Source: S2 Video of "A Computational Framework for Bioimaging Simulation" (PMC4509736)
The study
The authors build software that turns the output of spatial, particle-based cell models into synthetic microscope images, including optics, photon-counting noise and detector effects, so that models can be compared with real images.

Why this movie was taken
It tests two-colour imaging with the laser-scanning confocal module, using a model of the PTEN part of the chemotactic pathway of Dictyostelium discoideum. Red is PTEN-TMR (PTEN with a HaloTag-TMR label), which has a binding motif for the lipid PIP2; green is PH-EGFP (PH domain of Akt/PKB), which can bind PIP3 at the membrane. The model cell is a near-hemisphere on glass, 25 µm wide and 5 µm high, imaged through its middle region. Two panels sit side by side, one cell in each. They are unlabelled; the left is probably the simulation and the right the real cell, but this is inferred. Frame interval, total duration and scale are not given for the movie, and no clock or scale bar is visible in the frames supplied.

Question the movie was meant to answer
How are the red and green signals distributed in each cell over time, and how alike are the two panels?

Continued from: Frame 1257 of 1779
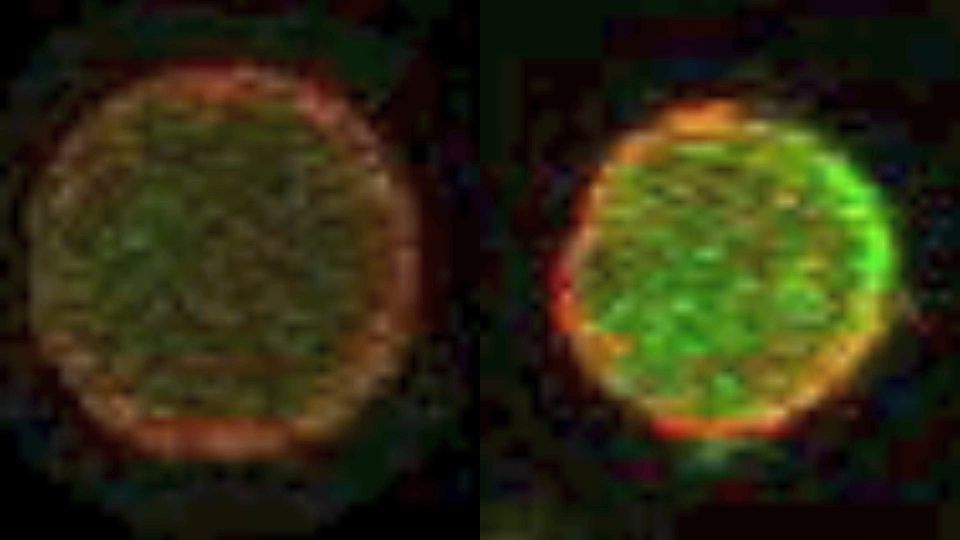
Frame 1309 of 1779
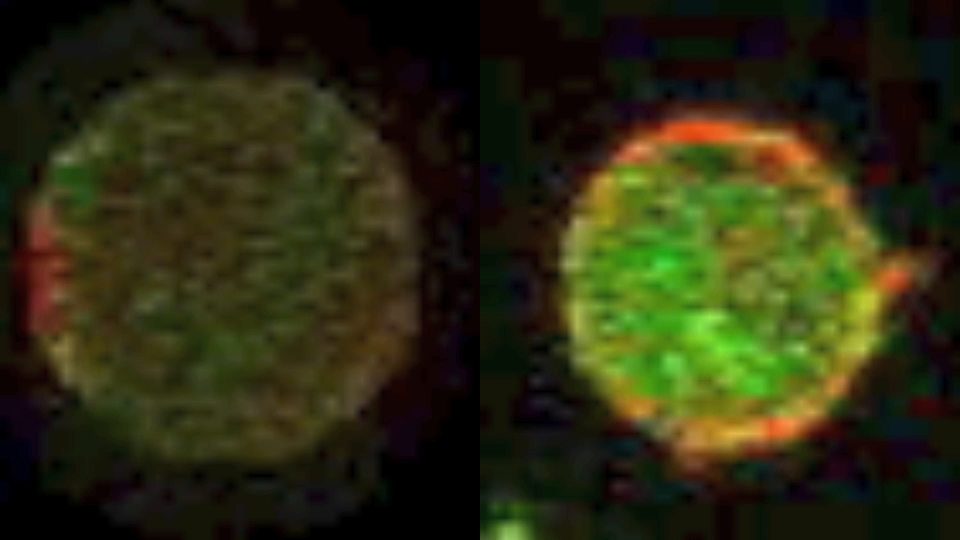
The probable real cell loses its right-hand PIP3 domain from the top downward, as PTEN closes in behind it. The PH-EGFP arc slides from the upper right to the right edge and shortens to a patch there, while mixed, then PTEN-rich signal follows it down. PH-EGFP-rich patches then appear in the nearby interior and toward the base as the rim patch fades. The domain may be moving onto basal membrane that enters the optical section, or being internalised by macropinocytosis; neither is established. A thin PTEN-rich projection grows out beside the domain and persists, so it is more likely a retraction fibre than a PIP3-driven front. The left edge ends mixed.

The modelled cell, sampled several times per cycle here, goes from broad rim coverage to a shrinking left domain, then the right and base, broad coverage and the left again. Matching states recur about 35 movie frames apart, directly supporting the forward order and the roughly 33-frame period. PH-EGFP again flanks the final left PTEN patch, most clearly above it.

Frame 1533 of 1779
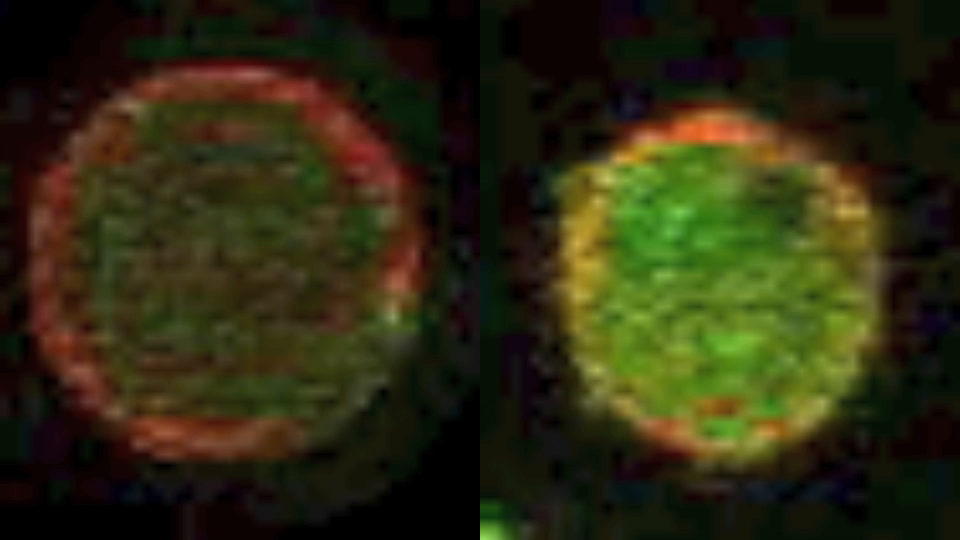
The probable real cell passes through a phase without any strong PIP3 domain, its lipid zones only weakly separated. PTEN-TMR concentrates first on the upper left, then the right edge, and finally the top. Weak PH-EGFP domains still form: one slides from the left edge to the lower left (about frames 1312 to 1336), and a fainter one lies at the upper left (1462 to 1495). PTEN probably keeps PIP3 low enough that neither grows. PTEN-TMR has by now lost about a fifth of its early signal in the interior as well as the rim, while interior PH-EGFP has not, so dye bleaching probably adds to the mixed look; but the reporters also oppose each other less along the rim, so exclusion itself seems weaker. The projection moves to the upper right, thins and disappears without becoming a front. The void drifts from the upper left to beneath the top, vanishes, then returns at the upper right, as a slowly moving, discharging vacuole might.

The modelled cell keeps its rhythm and its overall PTEN level. PTEN rebuilds on the right, spreads around the rim and clears toward the left, with a brief PH-EGFP pulse behind it.

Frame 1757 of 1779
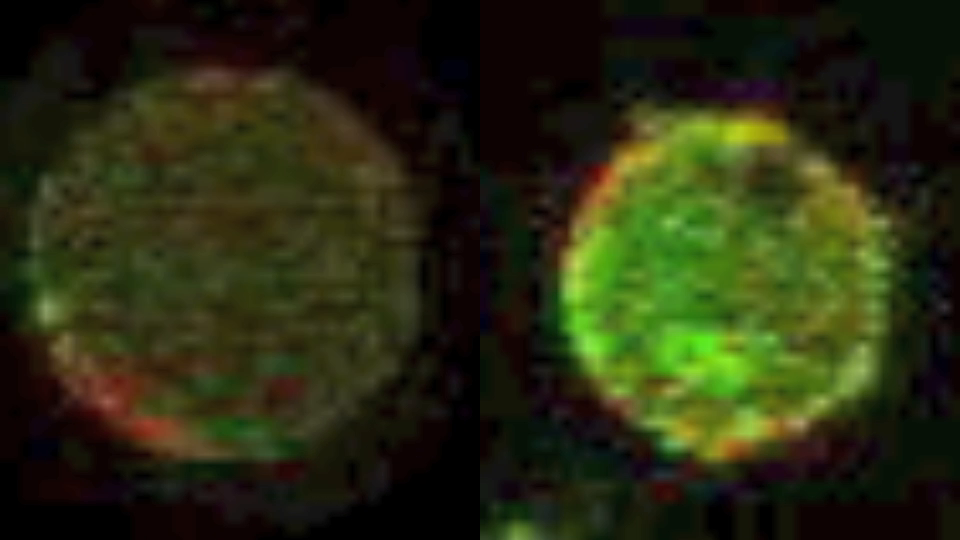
The probable real cell leaves its weakly separated phase and makes PIP3 domains again. Its rim at first stays mostly mixed, with brief PH-EGFP patches on the left and lower right. At about frame 1678 a domain forms at the upper right and slides to the top over some 40 frames, ending where a small PH-EGFP-rich bulge later appears. Another then lines the left edge from about 1729, with faint signal at the lower right, leaving PTEN on the upper left and base. Local PIP3 feedback probably ignites at several sites, and at least one of these domains moves. A PH-EGFP-rich interior patch near the lower left lasts from about 1612 and brightens before the left arc, perhaps basal PIP3 feeding the rim. The thin right-hand projections carry PTEN and vanish, so they look more like retraction fibres than fronts.

The modelled cell goes on cycling, now at about 35 frames per cycle rather than 33, so its period varies. PTEN still clears with PH-EGFP on both flanks, but the boundaries now tend to meet at the left or lower left, where earlier they met nearer the upper left.

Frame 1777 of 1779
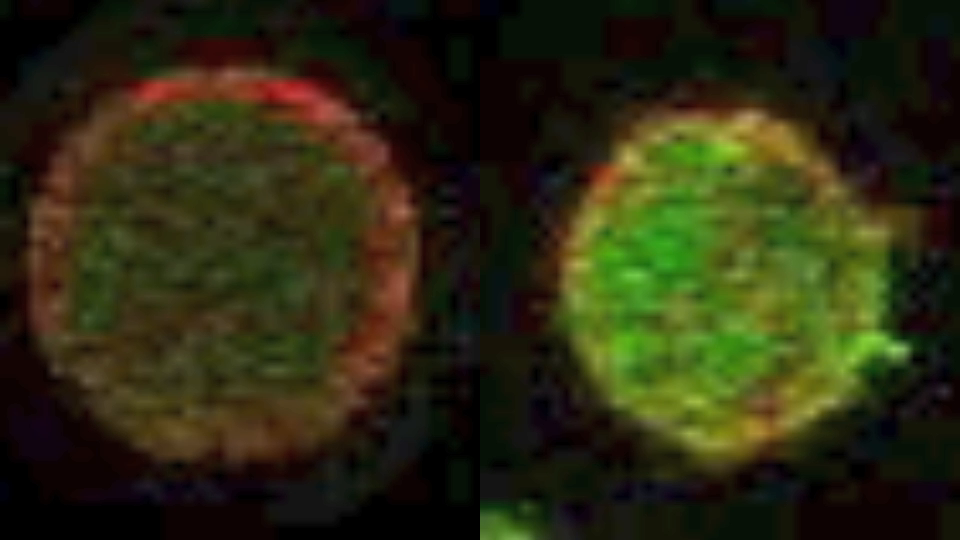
The modelled cell reloads its membrane with PTEN within about half a cycle. The lower-left PTEN-TMR patch disappears first, leaving faint PH-EGFP there. PTEN then returns weakly on the right, spreads over the top and left into a nearly complete ring, and strengthens most at the top as the base begins to weaken. This forward order again suggests rebinding from the cytosol where the membrane can hold PTEN once more, and it fits the same cycle of about 33 to 36 frames.

The probable real cell loses its left PIP3 arc early, and the bright interior patch goes with it; mixed signal then covers most of the rim. A small PH-EGFP-rich spike then grows at the lower right and blunts, with only a short PH-EGFP stretch of rim at its base. It is probably a local actin protrusion, unlike the faint PTEN-bearing projection above it.

The panels thus share reversible PTEN loss linked to PIP3, but the model repeats it rhythmically with dim, few-frame PIP3 pulses, whereas the real cell makes irregular, longer-lasting domains and protrusions.

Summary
PTEN and PIP3 exclude one another on the membrane. From other work, PTEN converts PIP3 to PIP2, while PIP3 weakens PTEN's binding, and an excitable input turns this into repeated PIP3 waves (PMC6203803). In both cells, PTEN-TMR and PH-EGFP also fill the interior, a cytosolic pool that probably lets PTEN unbind and rebind elsewhere.

Times are frame numbers, as no interval is given. The modelled cell oscillates from the start, about every 33 frames (33 ± 3, nearer 35 after 1500). In each cycle PTEN usually builds first on the right or base and last on the left, then clears in that order, with a PH-EGFP pulse of about 3 to 6 frames on its retreating edge (376 to 403).

The probable real cell began with a right-hand PIP3 arc (1) and had a nearly continuous PTEN rim by 193. PIP3 domains then recurred irregularly. Some travelled: top to right (298 to 316) and right to base (739 to 811). Others stayed, at the base for some 130 frames (949 to 1081) and on the right (1183 to about 1300). A weakly separated phase followed (1309 to 1533), then brief domains.

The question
The movie answers it partly. Both cells carry PTEN at the rim in reversible domains over a mixed interior, and both lose it where PIP3 rises. Frame 1 (probable real cell) and frame 196 (model, PTEN patch flanked by PH-EGFP) show this.

They differ in how PIP3 is held. In the real cell PH-EGFP is strongest where PTEN is lowest, in domains lasting up to 130 frames. In the model it peaks while PTEN is falling, then both are low until PTEN rebuilds. Relative to its own rim, the model's PIP3 signal rises almost as much, about 1.6-fold against 1.7-fold, so its faintness is mostly dimness and brevity. Rhythm is regular only in the model, and only the real cell makes protrusions. Real PTEN-TMR falls by about a quarter in the interior and a third at the rim, while PH-EGFP holds steady; bleaching is likely and adds to the late mixed look. Panel identity is inferred, though the left outline never moves, and without a shared timescale rates cannot be compared.

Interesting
First, the modelled wave usually starts on the right or base and ends on the left, often arriving by both sides, and PTEN is already rebuilding at its origin as the far side empties. I am sure of the pattern, less of the cause: membrane diffusion could spread the front and cytosolic PTEN could couple opposite sides. Slowing PTEN diffusion or rebinding in the model would separate these.

Second, the real cell's PH-EGFP-rich interior patches brighten before rim arcs (940, 1612 to 1756) or appear as one fades (1300). They could be basal PIP3 waves or macropinosomes; confidence is low, because one optical section cannot separate them. Simultaneous TIRF and confocal imaging with a fluid-phase dye could.

Third, real domains either travel or stay. From other work, actin can stabilise PIP3 domains (PMC6432713), and this cell's PH-EGFP-rich protrusions hint at active actin, while its PTEN-bearing projections may be retraction fibres. Nothing here reports actin, so confidence is low. An actin reporter with and without latrunculin would test it.

